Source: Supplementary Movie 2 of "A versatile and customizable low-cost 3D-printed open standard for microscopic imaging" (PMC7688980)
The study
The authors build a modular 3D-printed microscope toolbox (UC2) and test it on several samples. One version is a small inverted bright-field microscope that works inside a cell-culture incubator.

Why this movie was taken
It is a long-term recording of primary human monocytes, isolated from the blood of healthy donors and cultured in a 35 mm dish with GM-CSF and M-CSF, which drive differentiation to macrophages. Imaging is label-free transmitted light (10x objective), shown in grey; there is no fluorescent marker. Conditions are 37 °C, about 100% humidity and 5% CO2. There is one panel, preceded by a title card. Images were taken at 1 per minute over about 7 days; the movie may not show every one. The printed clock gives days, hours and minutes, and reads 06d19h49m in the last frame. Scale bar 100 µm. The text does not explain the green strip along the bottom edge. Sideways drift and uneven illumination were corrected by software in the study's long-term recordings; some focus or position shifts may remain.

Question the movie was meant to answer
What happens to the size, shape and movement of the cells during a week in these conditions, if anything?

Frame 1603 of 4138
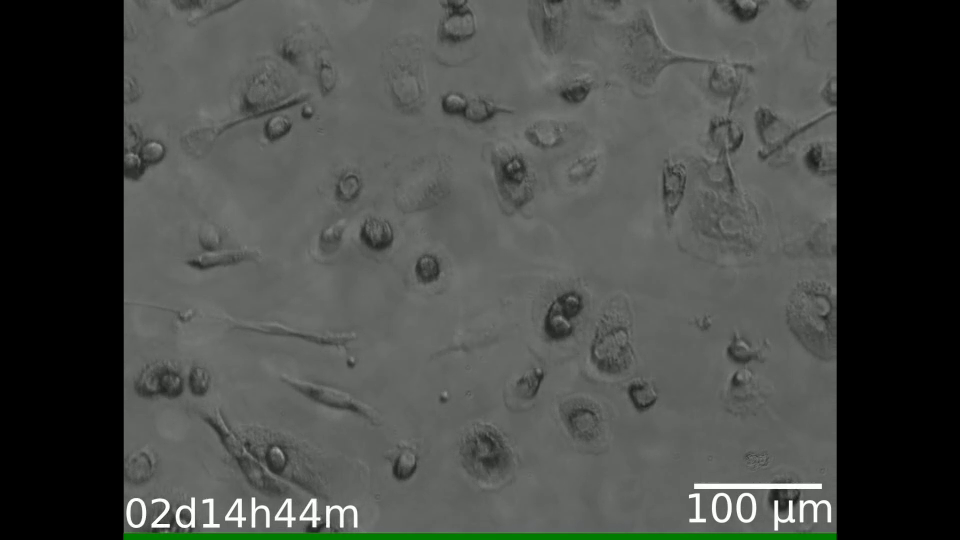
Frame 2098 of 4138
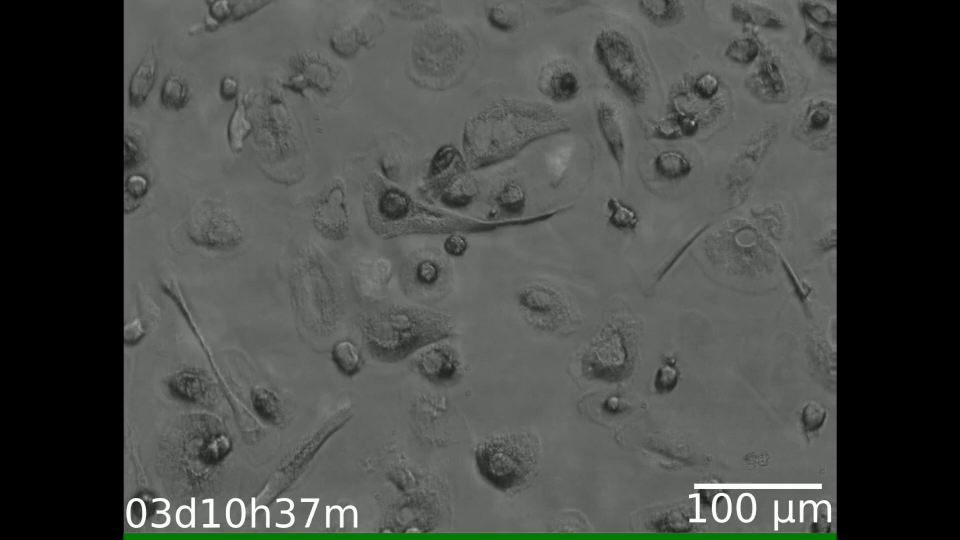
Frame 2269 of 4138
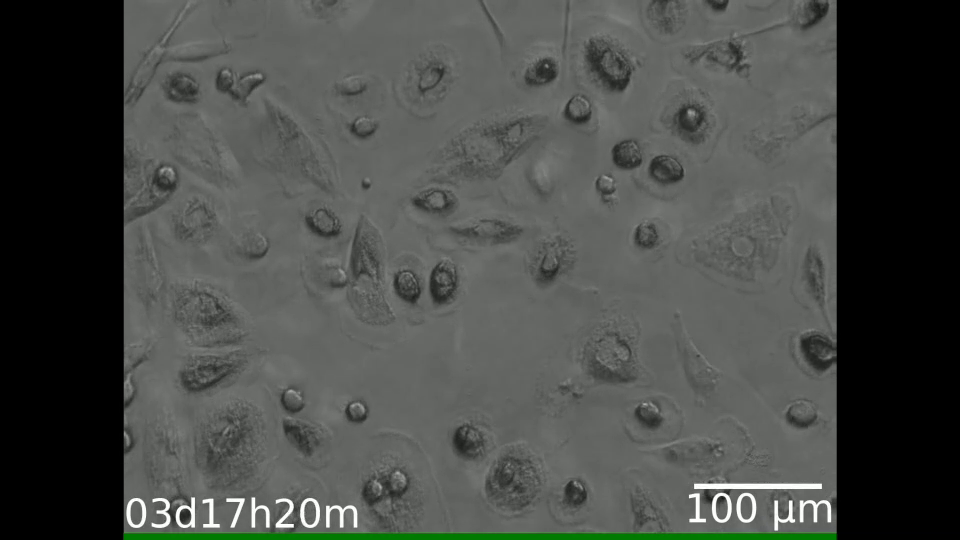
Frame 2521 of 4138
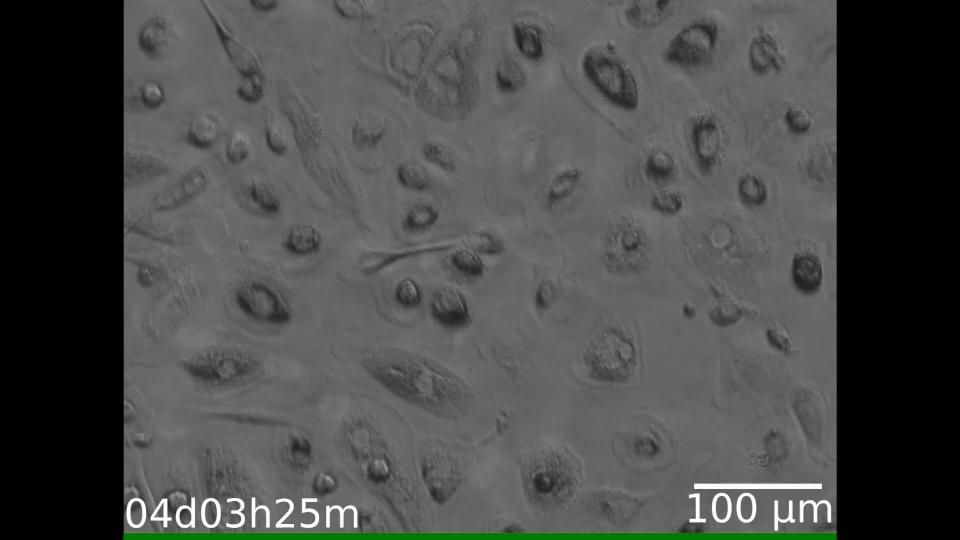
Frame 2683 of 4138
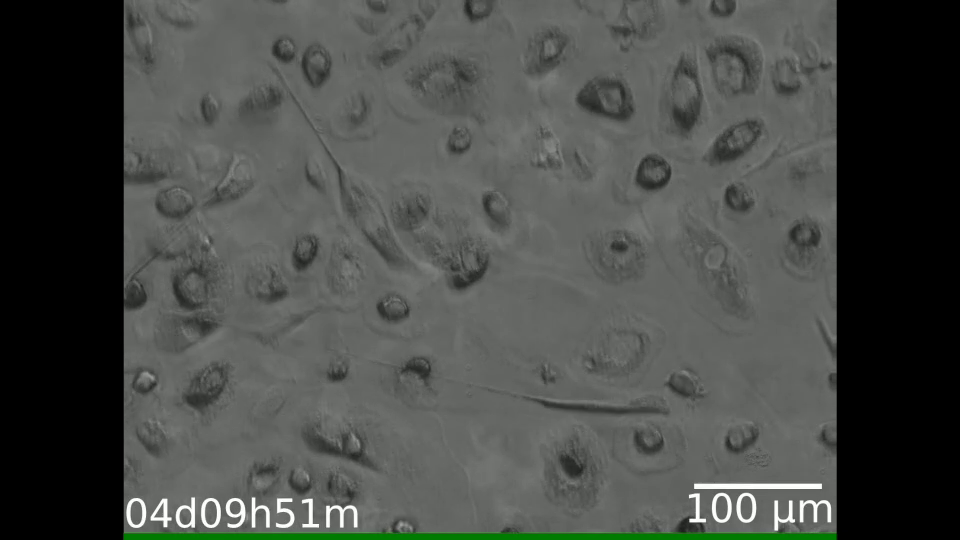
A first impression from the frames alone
A compact cell appears to stay at one spot for about 3.5 days and thicken or enlarge without spreading. Seen: a dark round cell occupies nearly the same place in almost every sampled frame from 2d02h42m to 5d16h22m, with a slow shift of only a few tens of µm. It is about 17-19 µm wide early and about 25 µm wide by 5d10h-5d15h; a circular skirt is visible in many frames. Around frames 1894-2012 spindles cross the spot, so identity there is less certain. The notes treat compact cells as the less responsive remainder; this one suggests a route of growth in volume with a static, domed body. If roughly spherical, that diameter change means about a doubling of volume (inference). Firm adhesion, a different subset, or a cell preparing to divide could explain it.

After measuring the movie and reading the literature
A near-stationary macrophage widens and its skirt retracts
One immune cell stayed within about 60 µm of one spot for roughly three and a half days while its round body widened from about 18 to 26 µm, but it first spread a thin skirt up to about 48 µm across and then lost it, and the full sequence was seen in only this one of five long-staying cells.

Human blood monocytes in growth factors become macrophages over a week, enlarging and taking round or spindle shapes. The first reader picked a compact cell that seemed to stay in place for 3.5 days and thicken without spreading. Volume and mechanism cannot be tested in this movie.

The sighting holds for one cell. The same dark cell can be followed in strips about 17-35 min apart from frame 1275 to 3480. A spindle lies across it at 1863-2031, but the round body stays visible. It ends 52 µm from its position at 1303 and never strays more than about 62 µm, so this is slow drift, not fixation. Its body widens from 18.4 to 26.2 µm by circle fitting and from about 20 to 25 µm by thresholding. Focus is an unlikely cause: sharpness is nearly flat and weakly related to width inside each period.

The interpretation needs two changes. First, the cell did spread. A thin skirt grew from about 32 to 48 µm across by frames 2416-2500, became faint and one-sided, and was absent by about 3354. Second, widening looked stepped: 19-20 µm until about 2500, 23 µm by about 2580 while a neighbour touched it, and more at about 3100-3200 as the skirt shrank. That suggests a change of shape laid over growth. The claimed doubling of volume is unmeasured. A thin skirt probably could not supply a doubling, so some growth is likely (inference).

I then asked whether the sequence repeats. It is complete in 1 of 5 resident cells viewed. Two others reduced or lost a skirt; two flattened instead, one after holding its skirt for well over a day without clear body widening. So this is not shown to be a general route. Larger size late in culture is not special: other compact cells have a median of 19.1 µm early and 23.0 µm late, although the detector is rough and counts cells repeatedly, and the paper plots rising average area.

The target does not divide through 3578, but its neighbour does at 3508-3515. That division is printed in Supplementary Figure 2, where the target is the unlabelled dark cell at the left edge. The idea of an inert remainder fails for this cell, which moves again at about 3480.

Coexisting round and spindle macrophages are known, as is rounding after loss of adhesion in another cell type. A limited search found no multi-day trace of this kind. What is left is one unlabelled cell's history, a clear but modest case of known growth and shape change.

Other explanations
1. Growth in volume with no spreading (first reader): "without spreading" is contradicted by the skirt trace; net volume gain possible but unmeasured (as only cause, 10%).
2. Shape change at constant volume: fits the fast steps and skirt loss; weakened by the wider late population and the size of the change; cannot be excluded without height (15%).
3. Several cells taking turns: not seen in near-continuous strips, 1275-3480; residual 2%.
4. Focus or display artefact: sharpness nearly flat, weak mixed-sign relation inside windows, two methods agree on the rise; residual 3%.
5. Preparing to divide: target did not divide in 3431-3578. Its neighbour divided at about 3508-3515, the division in Supplementary Figure 2. After about 3578 the target may become a spindle; identity is uncertain.
6. Engulfment or fusion with the neighbour touching it at about 2514-2556: neighbour still present afterwards, so whole-cell uptake rejected; partial uptake not excluded.
7. Inert or dead remainder: rejected for this cell; it carries a changing skirt and moves again.
8. Distinct subset or firm adhesion: untested, no marker.

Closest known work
Nearest opened: PMC7688980 (source), same culture: average area growth and round/elongated shapes; no per-cell trajectory. Left as new: one cell's multi-day trace of skirt out, skirt lost, body wider. PMC6581961 (opened, passages): human monocyte-derived macrophages form coexisting round and spindle types; fixed-point morphology in the passages read, no tracking. PMC10165398 (opened, passages): HeLa cells round up after partial loss of adhesion; similar shape change, but induced, in minutes, another cell type. PMC4510452 (abstract only): proteomics of round and spindle types. PMC11687909 (abstract only): motility and shape of mouse macrophage subtypes.

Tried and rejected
Dark-threshold segmentation alone broke on bright centres and touching cells, so an edge-circle fit was added; that fit fails during spindle overlap. The debris fixed in the frame is not a safe drift reference; frame-to-frame registration was used. The population detector finds 2-7 compact cells per frame and mixes in small false fits; with all fits kept, later medians vary between 19.9 and 23.8 µm rather than rising steadily, so the rise rests partly on the >14 µm cut. Movie 1 median images gave no usable long-resident cell. Looked for and not seen in the target at 1275-3480: replacement, whole-cell engulfment, division. A repeat test on residents in this movie failed as a general cycle. Searches for single-cell size traces in human monocyte culture found none. Two early script errors were rerun.

